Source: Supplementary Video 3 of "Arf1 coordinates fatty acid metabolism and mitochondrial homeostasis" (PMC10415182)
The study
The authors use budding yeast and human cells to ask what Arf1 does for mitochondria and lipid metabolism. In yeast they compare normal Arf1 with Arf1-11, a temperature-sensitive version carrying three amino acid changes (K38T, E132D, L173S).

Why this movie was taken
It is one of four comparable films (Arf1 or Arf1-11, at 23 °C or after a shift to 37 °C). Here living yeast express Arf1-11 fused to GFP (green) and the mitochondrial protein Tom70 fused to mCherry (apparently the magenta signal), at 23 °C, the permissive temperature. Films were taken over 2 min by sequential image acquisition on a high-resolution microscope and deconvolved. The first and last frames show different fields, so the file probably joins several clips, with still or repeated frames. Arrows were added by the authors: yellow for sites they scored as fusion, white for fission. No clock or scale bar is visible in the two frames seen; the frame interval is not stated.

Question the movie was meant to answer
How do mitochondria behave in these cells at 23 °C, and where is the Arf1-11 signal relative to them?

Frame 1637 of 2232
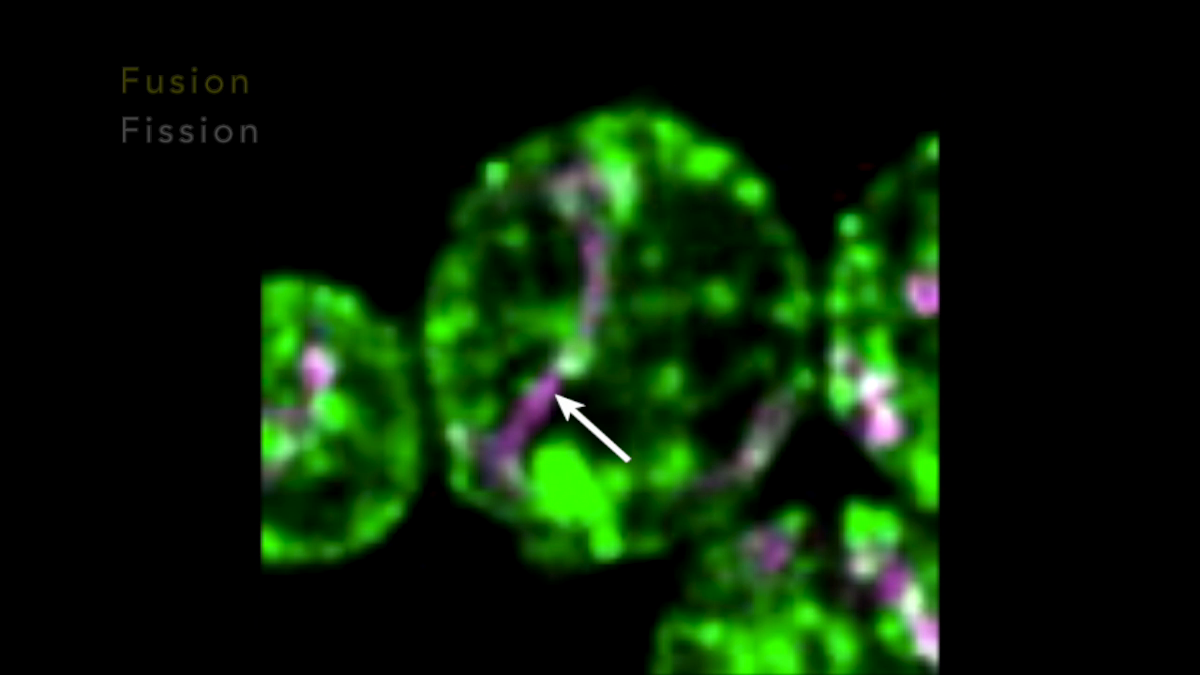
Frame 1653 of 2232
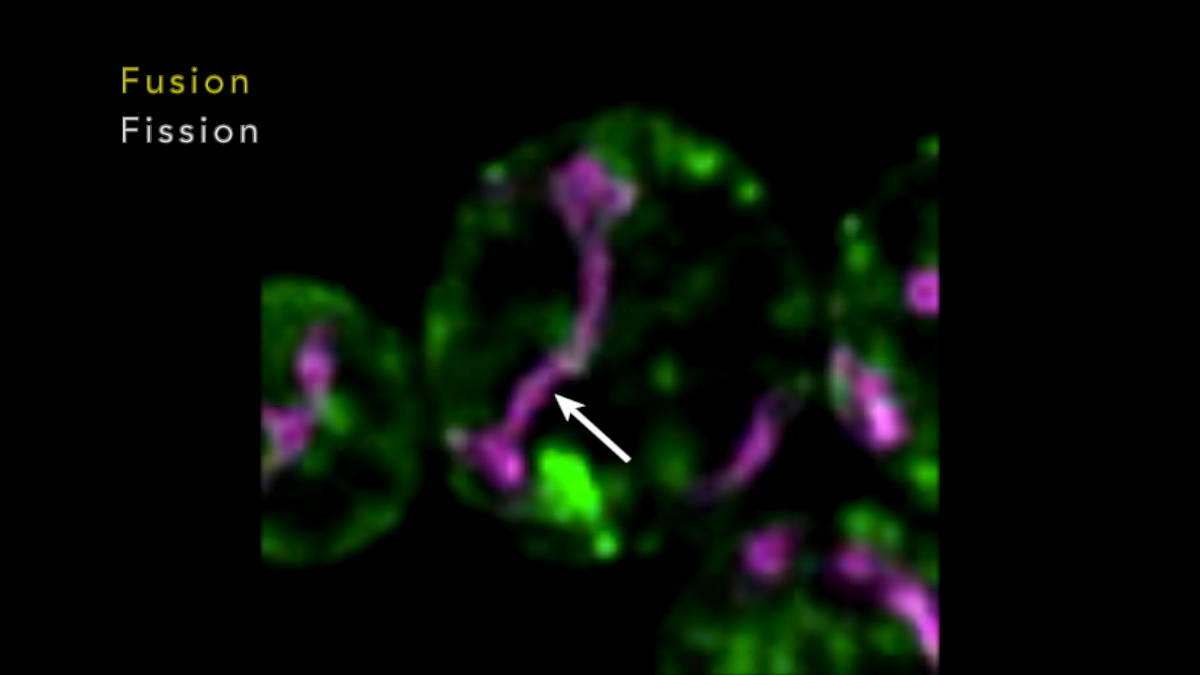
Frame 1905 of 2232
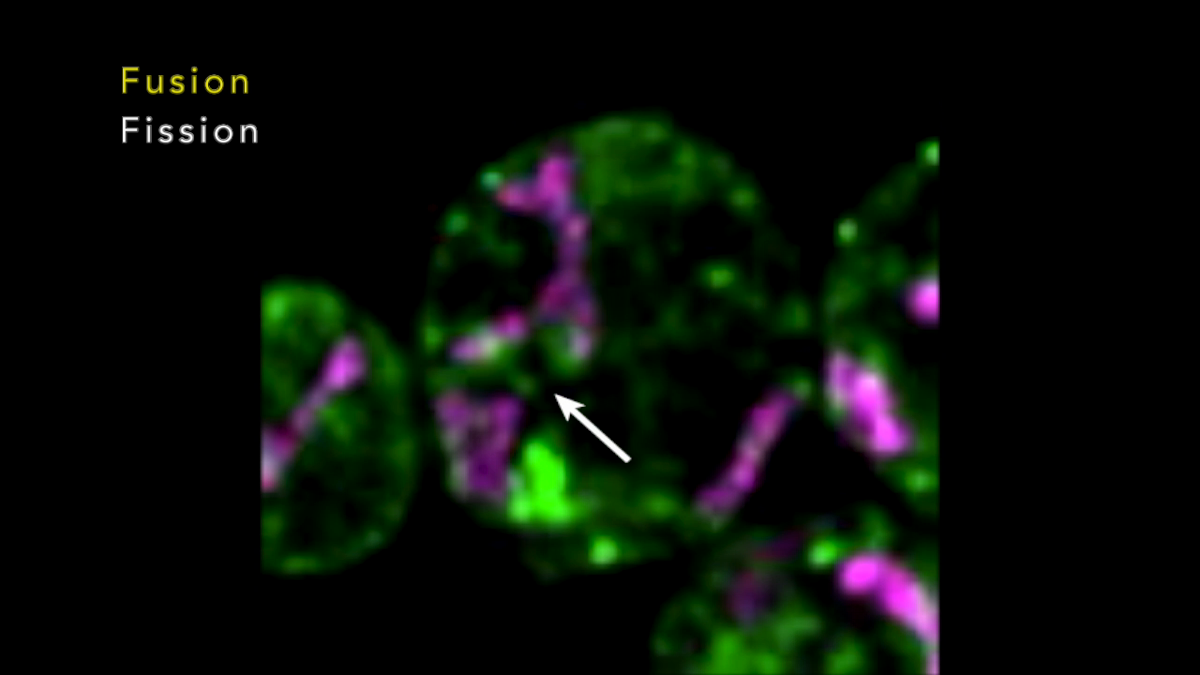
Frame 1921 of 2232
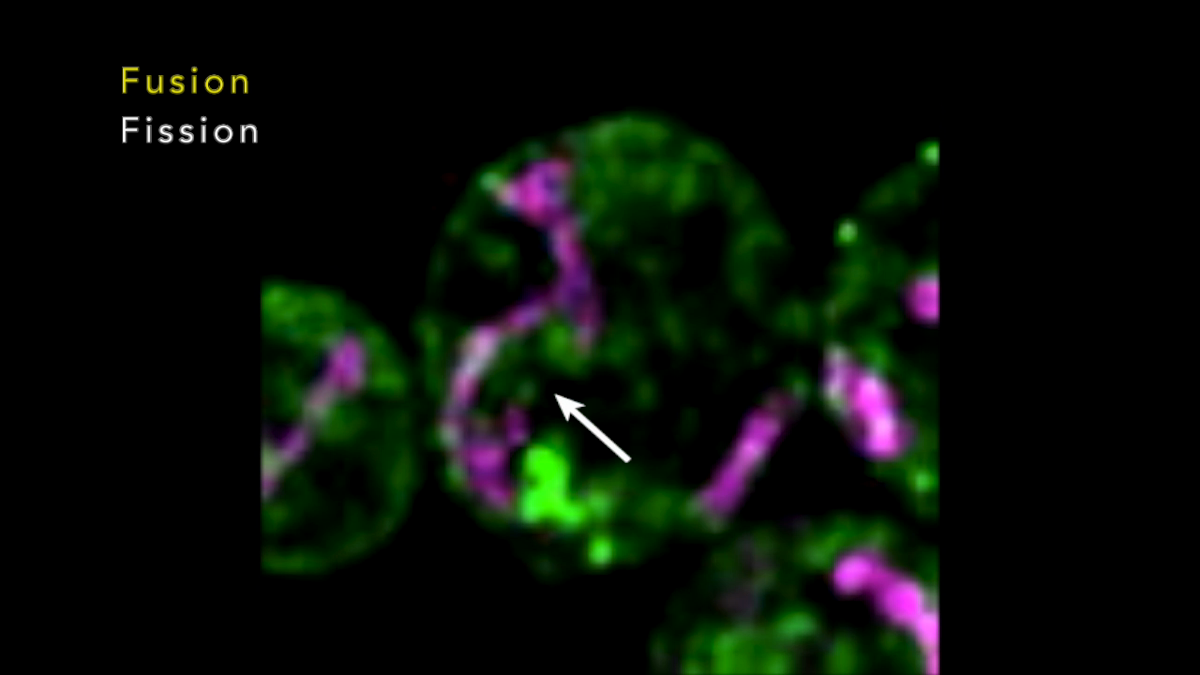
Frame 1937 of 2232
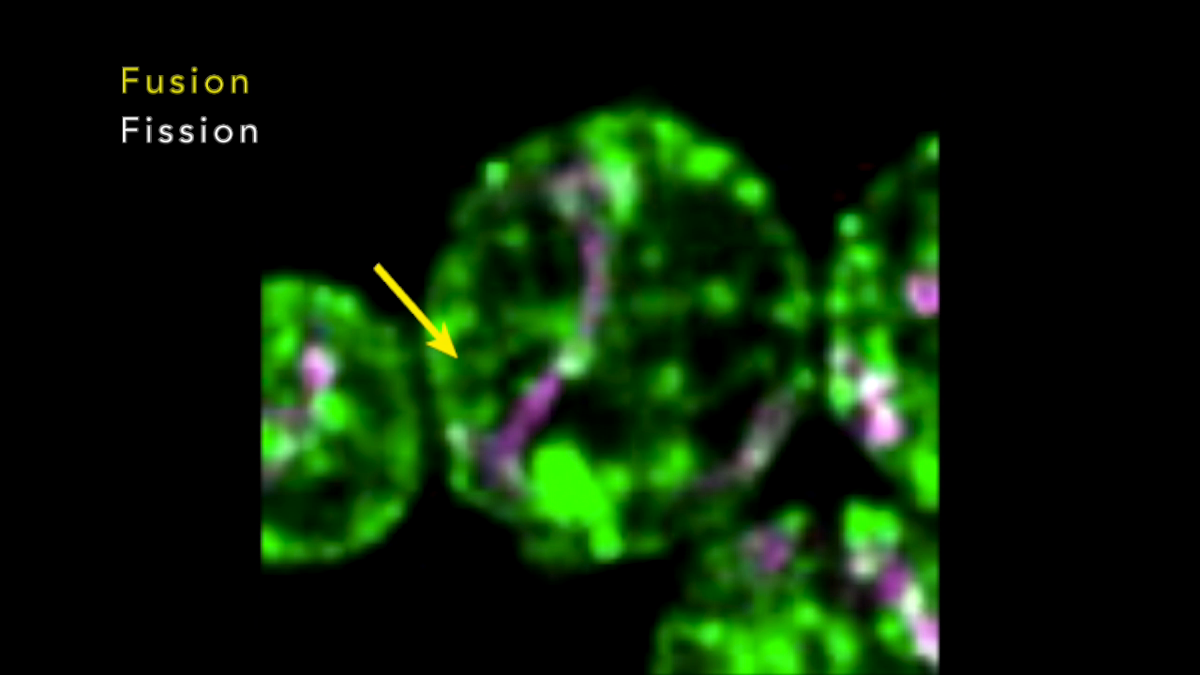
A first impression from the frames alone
One mitochondrial connection is cut as another forms, so connectivity is rewired rather than lost. The straight tubule thins at the arrow (1722, 1779) while a finger from the lower mass rises along the cortex. At 1835 the tubule is cut with a free tip, and a continuous Tom70-marked cortical branch already joins the upper arm to the lower mass. The notes place both completions in the same sampled view, and describe tip contact and waist opening at similar times in the second recording. Known: Fzo1/Mgm1 fusion and Dnm1 fission are balanced over the whole network. Inference: a local mechanical or membrane-supply link could couple them at one site, for example a cut relieving tension so that the branch can extend. The replay is the same event, so this is only one strong case plus one weak one.

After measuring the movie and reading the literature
A mitochondrial link breaks as another forms
In one yeast cell a mitochondrial tube appeared to break and, about 6-12 seconds later, a side branch appeared to rejoin the same two parts by another route; this is a single event, and breaks and joins are frequent enough here that the timing may be chance.

The tests that could show coupling (interval statistics in unselected cells, z-stacks, fission and fusion mutants) could not be run. What follows rests on one event in one cell.

Budding yeast mitochondria form a small tubular network that is continually cut and rejoined. The first reader proposed that in one Arf1-11 cell a link is cut as another forms, perhaps by a local mechanical link.

The change is there. The third recording holds 20 distinct images at about 6 s each, and its second pass is the same data. I measured the weakest Tom70 signal along each route between the upper arm and lower mass. The straight tubule keeps 92-103% of tubule brightness for the first 24 s, dips to 32% at 36 s and recovers, then falls to 15% at 66 s, 22% at 72 s and zero from 78 s. The cortical route is zero through 72 s and 75% at 78 s. The cut thus probably precedes the join, or shares its step. One correction: the crossing branch comes mainly from the upper arm and is a bud at about 54 s, before severing.

The topology is less firm. The new link falls to 6% at 114 s and returns to 70% at 120 s, and z-stacks are not stated for these films in the Methods passages read. Gaps and contacts here do not prove scission or fusion. The lasting waist gap with separated tips is the strongest part. There was no whole-cell shift or blur step, but total signal was not constant, especially in the first images.

The timing need not be special. The paper's plot reads about 0.9 fusions and 0.9 fissions per cell. If independent, 16% of fissions would have a fusion within 12 s, and 35% of cells showing both would have such a pair. In clips picked for display, one example is expected. Of seven finely viewed recordings, two show a close pair: this one, and a wild-type one whose "new" junction already carried signal and later weakened. Two other wild-type recordings have the events far apart, and the suggested second case here is not a pair.

The source paper shows this event in Fig. 1f and Extended Data Fig. 1B, as separate fission and fusion rows, with no link discussed in what I read. Fission followed by fusion is a described frequent pattern in mammalian cells, and branch outgrowth with tip-to-side fusion is described for yeast. Only the one-cell link exchange is left.

Verdict: observation confirmed; local rewiring in the plane supported for this event; cause untested, and chance suffices.

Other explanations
1. Local mechanical coupling: the cut frees the arm, so the branch reaches the cortex (about 11%). For: probable order; the branch moves fastest after the neck weakens (x 530 to 491 to contact). Against: bud and lower finger precede severing; 1 event; 5 of the 7 finely viewed recordings show no close pair; no perturbation.
2. A common pull extends the branch and strains the neck (about 10%). For: neck thinning and budding overlap at 54-66 s. Against: no cytoskeletal marker, untested.
3. Apparent topology from one optical plane (about 9%). For: the waist dip at 36 s reverses; the new link vanishes at 114 s and returns at 120 s; the Methods passages read do not state z-stacks for these yeast films; the out-of-plane objection of the first reader cannot be excluded. Against: lasting waist gap with separated free tips; no whole-cell focus shift.

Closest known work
Nearest opened: PMC3359327 (passages), HeLa and MEF cells: fission followed by fusion is the most frequent sequence (0.41 in HeLa) and opposite-type pairs exceed same-type pairs. Same: fission then fusion within tens of seconds. Differs: mammalian cells, followed through one mitochondrion, 15 s sampling. Left as new: only one yeast example in which one link is replaced by another between the same two parts.
PMC13545136 (opened, passages): yeast networks as graphs changing by fission, branch outgrowth, tip-to-side fusion and vertex flips, with a live yeast sequence. Same: the elementary steps seen here. Differs: no test of timed coupling in the passages read.
Abstracts only, not opened: PMC3486901 (tip-to-tip and tip-to-side events); PMC9725753 (fission and fusion machinery at shared ER contact nodes; here the sites are separate); PMC5679753 and PMC10998583 (force can induce fission); PMC4798454 (fusion-fission cycle in neurons).

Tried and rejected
The replay as an independent case: rejected, same data. The second recording as a weak second case: rejected. Simultaneous completion in one image: refined to near-loss at 66-72 s and joining at 78 s, though final loss could share the joining step. Whole-cell focus or stage jump: not found; local movement in depth not excluded. Single-threshold component labelling was unreliable at dim necks (a check calls the parts unjoined at 36 s and joined at 42-54 s), so the bottleneck measure was used; it sees both the visible cut and the visible joining. The first WT measurement failed in code and was redone. Searches found no direct report of locally coupled fission-fusion in yeast, within openly licensed titles and abstracts only.

